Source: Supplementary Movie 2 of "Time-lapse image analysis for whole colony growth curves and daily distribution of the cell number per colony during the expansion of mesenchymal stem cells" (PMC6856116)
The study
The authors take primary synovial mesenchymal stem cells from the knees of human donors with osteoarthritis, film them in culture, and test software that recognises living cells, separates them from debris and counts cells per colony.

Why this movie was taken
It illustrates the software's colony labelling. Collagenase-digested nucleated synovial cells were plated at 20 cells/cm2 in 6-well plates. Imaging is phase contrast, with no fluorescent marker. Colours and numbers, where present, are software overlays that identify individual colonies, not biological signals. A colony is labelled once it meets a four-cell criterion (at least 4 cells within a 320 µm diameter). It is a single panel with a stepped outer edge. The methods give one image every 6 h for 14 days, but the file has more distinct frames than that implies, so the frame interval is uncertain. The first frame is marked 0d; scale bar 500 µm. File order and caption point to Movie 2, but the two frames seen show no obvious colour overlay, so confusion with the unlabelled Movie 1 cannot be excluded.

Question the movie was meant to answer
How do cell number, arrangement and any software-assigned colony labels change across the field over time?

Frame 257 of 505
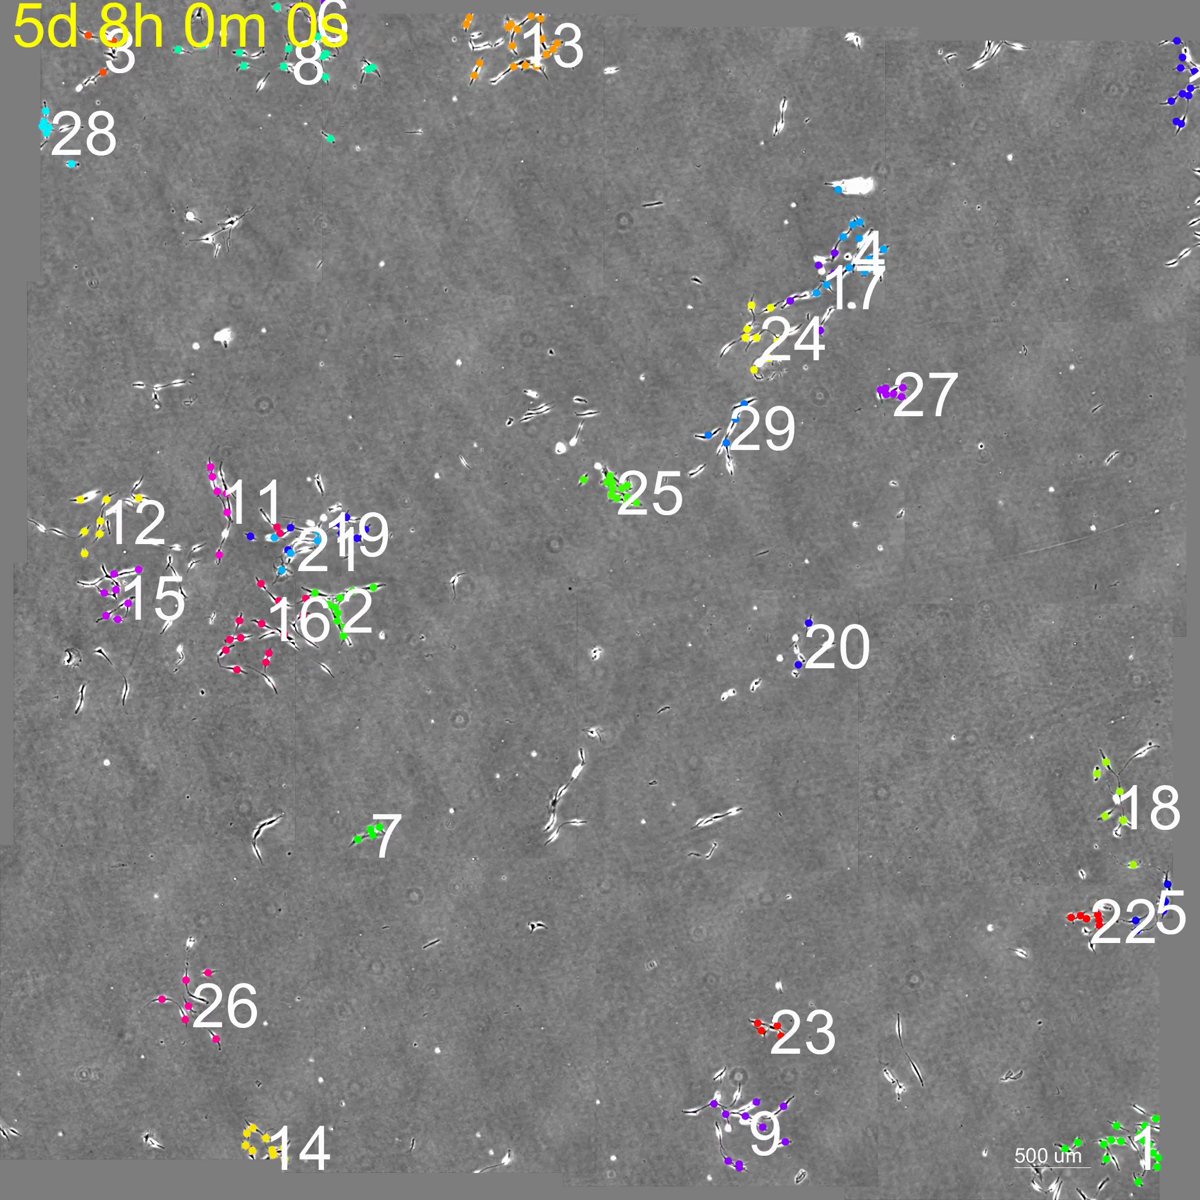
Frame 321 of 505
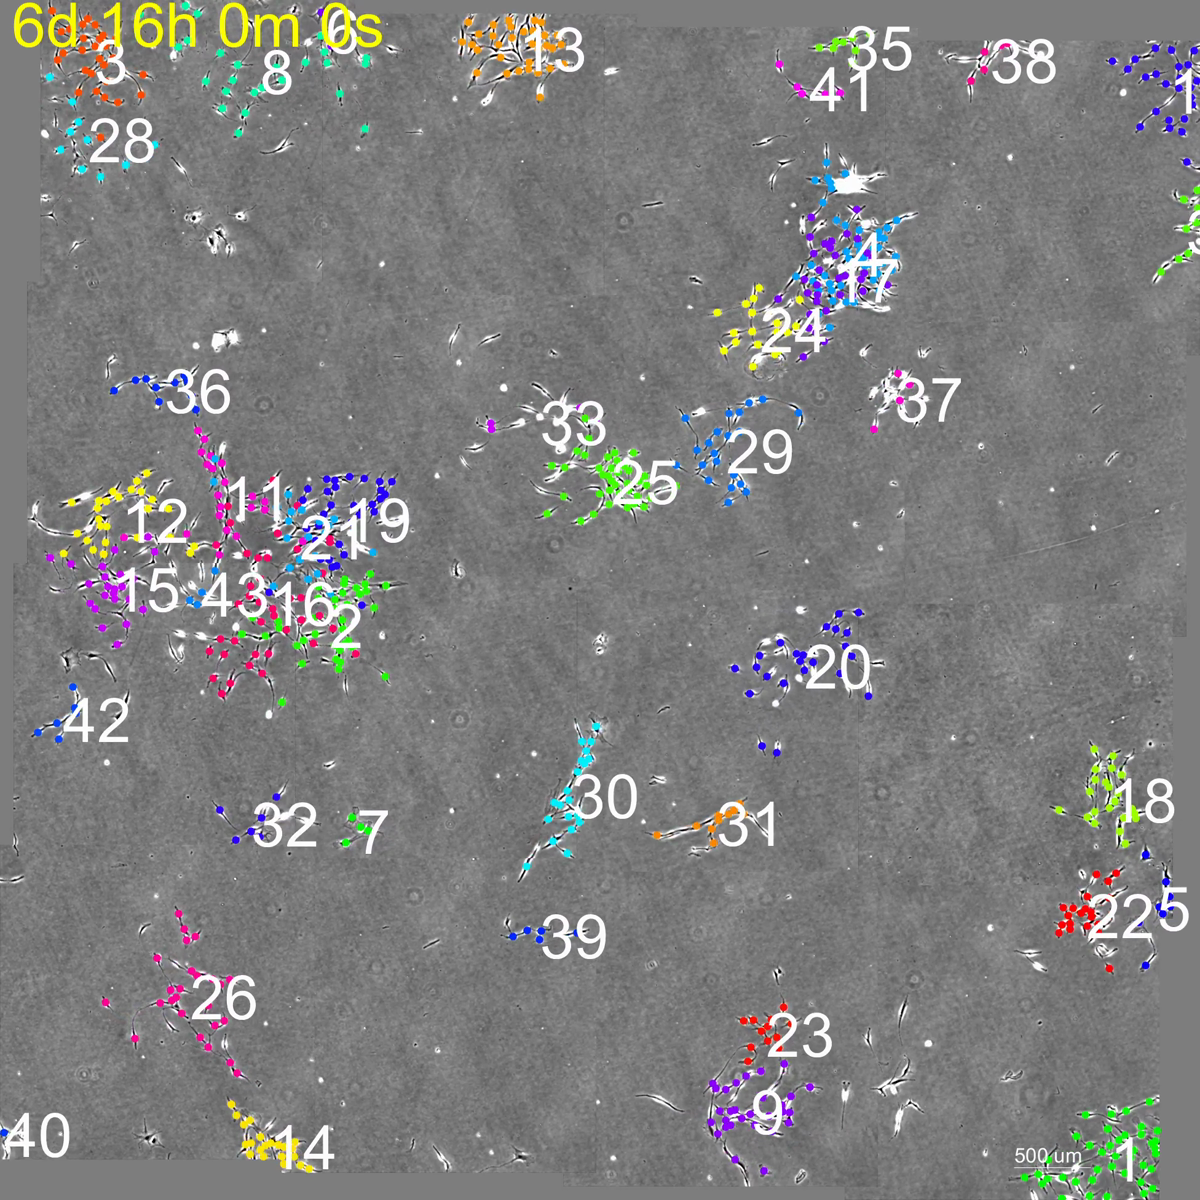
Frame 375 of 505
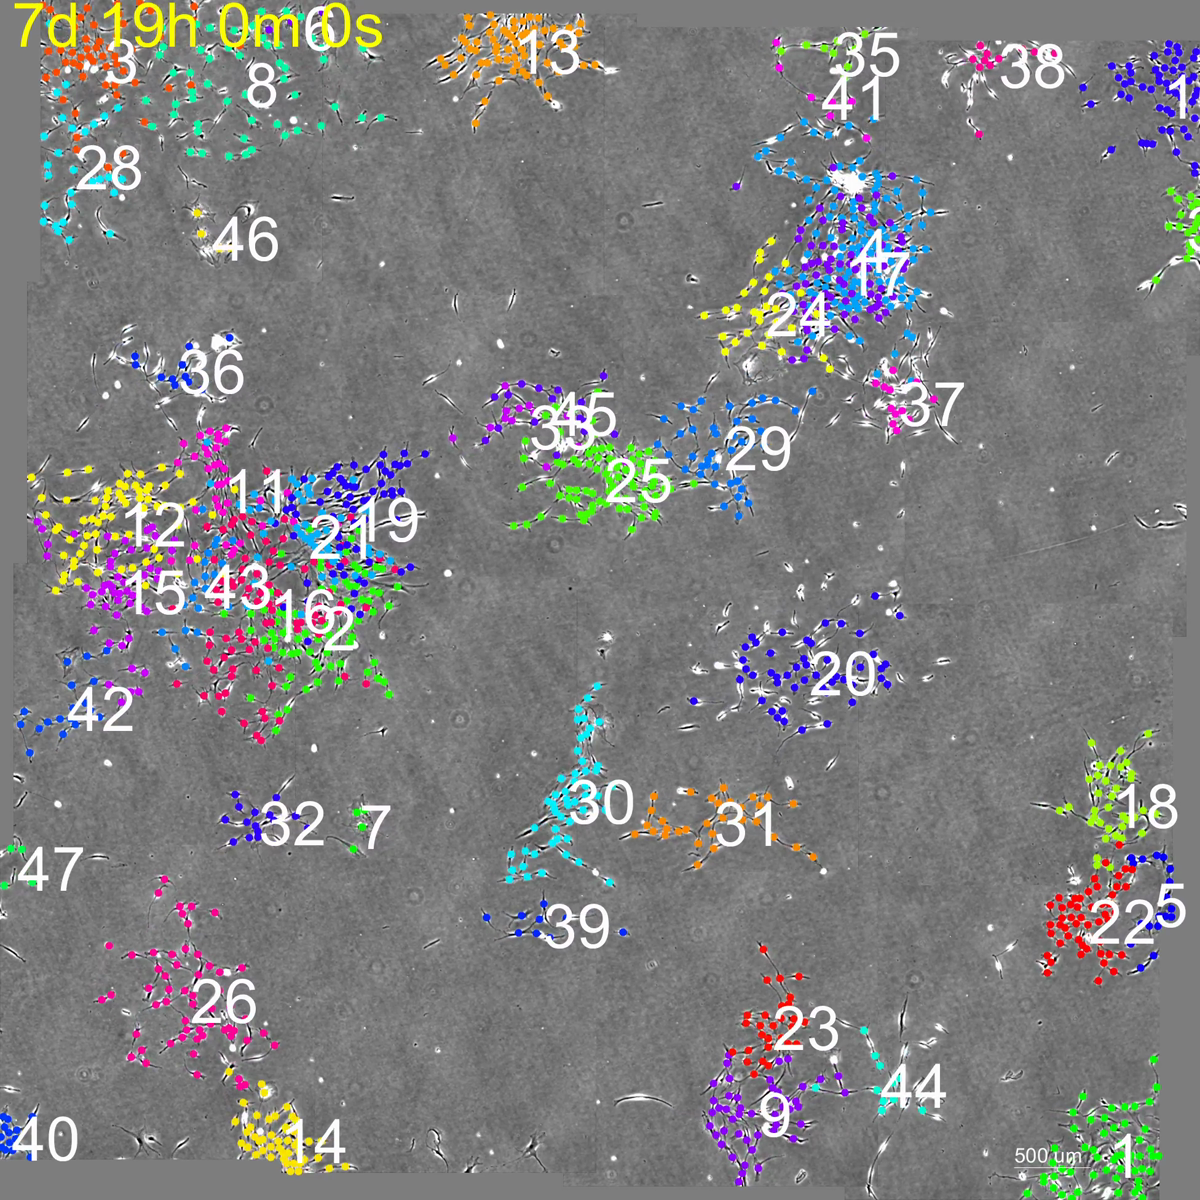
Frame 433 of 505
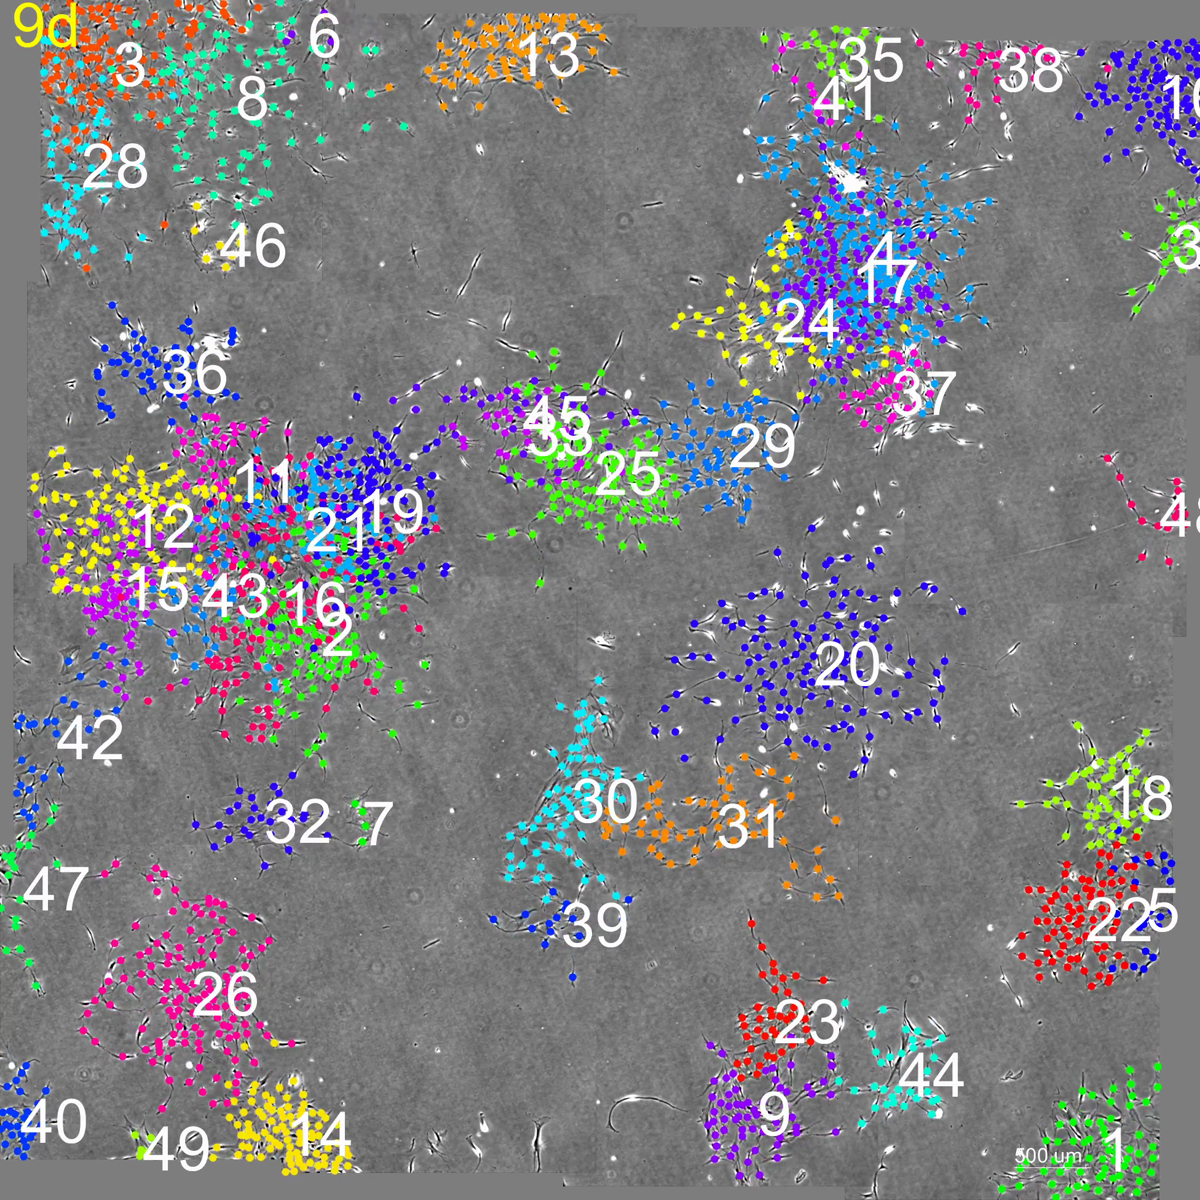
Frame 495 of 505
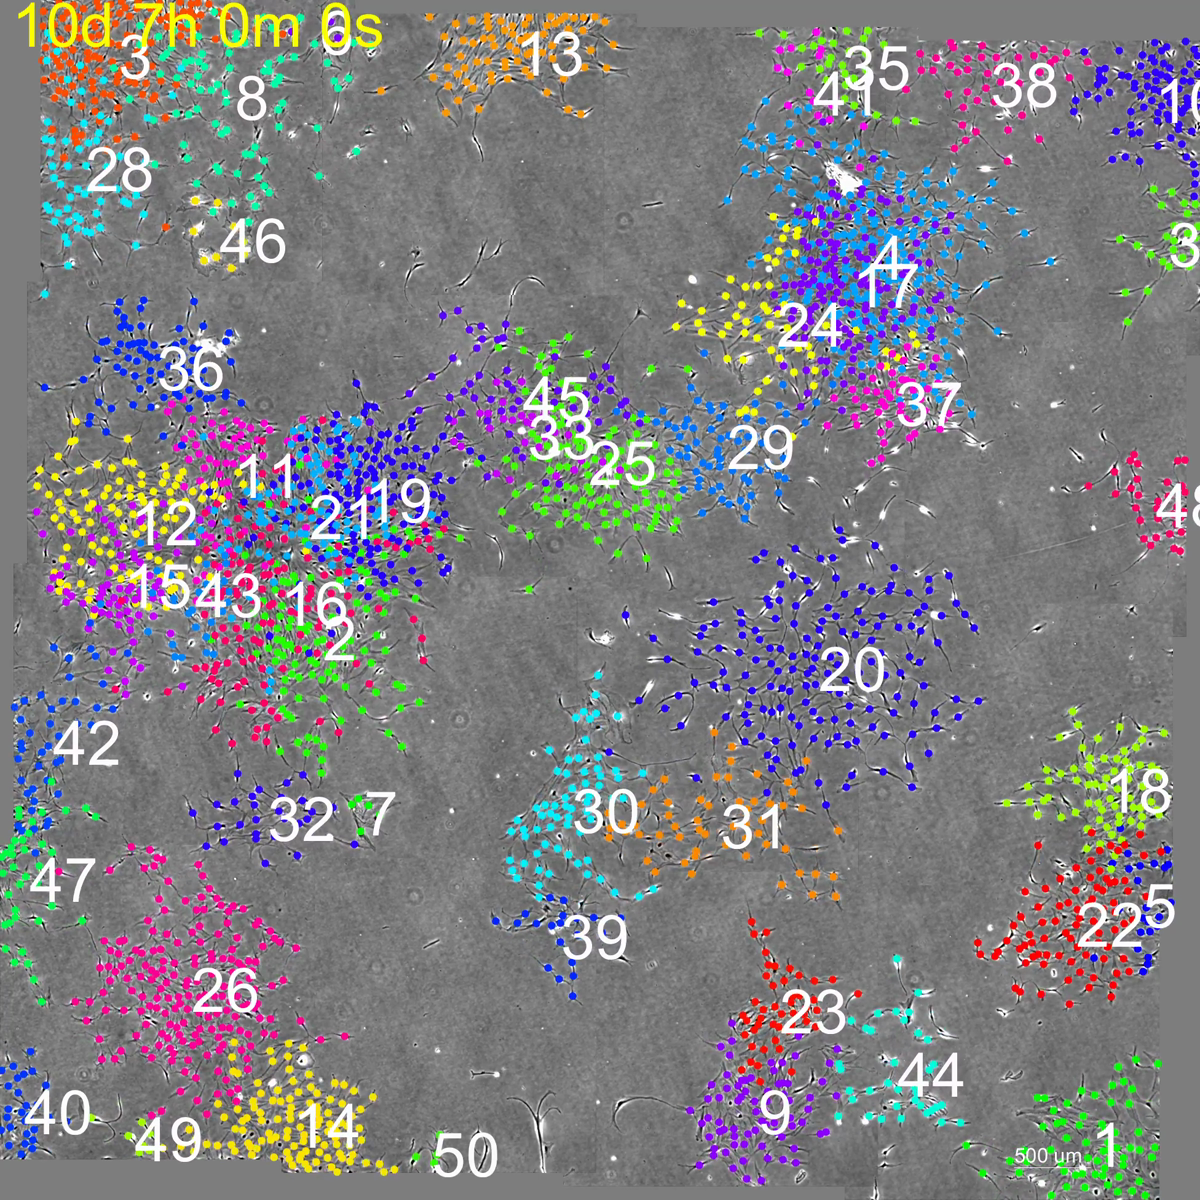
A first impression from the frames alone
A late founder overtakes the early colony beside it, which stalls at a handful of cells. Colony 7 meets the four-cell criterion by about 4d 4.5h, then stays at a handful of marked cells until 10d 7h. The spindle beside it is still single or just a bent pair at 5d 8h, is labelled 32 by 6d, and later holds a few tens of marked cells. Both groups share almost the same medium and local density, so depletion or crowding of the whole dish explains the inversion poorly. Early division therefore does not predict final clone size here. Early senescence, asymmetric loss of proliferative capacity, or division balanced by cell loss are inferences. If general, early colony labels would be a poor guide to clone quality.

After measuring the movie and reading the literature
Early clone stops at four cells; neighbour overtakes
In one dish of human joint-lining stem cells, one founder divided about two days before its close neighbour, but its group stayed at about four cells for the next week with no visible division, while the neighbour grew to at least 25 marked cells.

What could not be tested comes first: no marker or repeat culture exists, so the cause of the stop is open, and the finding is one clone of 34 colony clusters in one field. The wider claim, that early labels mislead, came out unsupported: over 44 clusters earlier label went with larger size (rho -0.48), and among early ones no relation was significant.

Two founders of human synovial cells sat near each other. Founder 7 divided at about 2d 4h and its daughters at 3d 9.5h and 3d 12.5h. Founder 32 stayed single until 4d 2h, some 46 h later. Colony 7 then stayed at about four cells for the seven days that remained, while colony 32 divided repeatedly to at least 25-27 marked cells.

Movie 1 shows the same field without overlays. In it, about four bodies persist in colony 7 and slowly branch and spread; none visibly divides, dies or leaves. At f240-f250 only three are clear before four reappear, so continuity there is inferred. A bright-body detector gives 0 events in colony 7 in the 100 frames after its label, 3-17 in the other 33 of 33 clusters, and 0 in 4 of 4 empty boxes. At a slightly lower threshold colony 7 shows two, so the montages carry the weight. The first report erred in one detail: at 5d 8h colony 32 was already a four-cell chain.

A division stop of the small clone fits best. Undercounting, migration into colony 32, and crowding are contradicted by the images. Senescence is plausible from shape, but the area measure does not separate the colonies. An inert round body touched one daughter before its second division; it could have harmed the clone, or been a late-attaching cell counted among the four.

The source paper prints this pair in Fig 1 without comment, reports a small class (25 of 140), shows weak prediction from day 4, and considers early cessation; S1-S4 add nothing on it. The nearest lineage study, PMC6447157, already describes non-dividing cells and slow progenies in bone marrow colonies without crowding; PMC13473582 agrees. What is left is a clean single example in synovial cells. EdU and a senescence marker on four-cell clones would decide the kind of stop.

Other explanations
1. Software undercount: contradicted; the unlabelled movie shows about four bodies. 3%.
2. Division balanced by death or departure: none seen, but the f240-f250 overlap and the 2 events at threshold 240 leave a small gap. 7%.
3. Colony 7 cells feed colony 32: contradicted; colony 32's first three rounds are followed from its own founder, and late contact comes from colony 32 towards colony 7. 2%.
4. Crowding or medium depletion: contradicted as main cause; colony 7 stops when the field is nearly empty and keeps free space. 3%.
5. Local insult from the inert round body that one daughter clung to at f134-174: untested, 10-15% as a cause of the stop. If that body was a late-attaching cell, one of the four may not be a granddaughter of founder 7.

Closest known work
Nearest: PMC6447157 (opened, passages read): time-lapse lineage of bone marrow stromal colonies; 22% of 52 progenies slow (<8 cells by day 4); 91% of colonies held non-dividing cells by day 4, not explained by cell contact. Same: early non-dividing cells and unequal output. Differs: bone marrow; non-dividing cells average 16% of a colony.
PMC13473582 (opened, passages read): 32 lineage-traced bone marrow colonies; cells that stop are large and flat; strong colony variation; early generations synchronous. Differs: tissue, and no wholly stopped four-cell clone in the passages read.
PMC6856116 (source, opened): same field; small class and weak early prediction; no lineage or division scoring.
Left as new: one whole small clone of primary synovial cells stopping after two rounds although it divided first.

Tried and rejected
Generalising 'early labels are poor guides': not supported. Over 44 rough clusters, earlier label goes with larger size at f495 (Spearman -0.48, p = 0.0009), against the claim, though later colonies had less time. Among 34 labelled by f300 rho = -0.20, p = 0.25; among 25 by f252 rho = 0.35, p = 0.08 (0.29, p = 0.17 without colony 7). Clusters are rough: shared hues, edge cuts, one timestamp cluster removed, and clusters below 16 dots other than 7 dropped (those dropped were first traced at f375 or later).
Footprint as a senescence measure: inconclusive.
Thresholds: 235 gave false events from the bright spot between cells; 240 gives 2 in colony 7; 243 and 246 give 0. 243 was chosen after seeing the data, so the montages are the main evidence.
Not possible here: EdU, senescence stain, repeat culture.

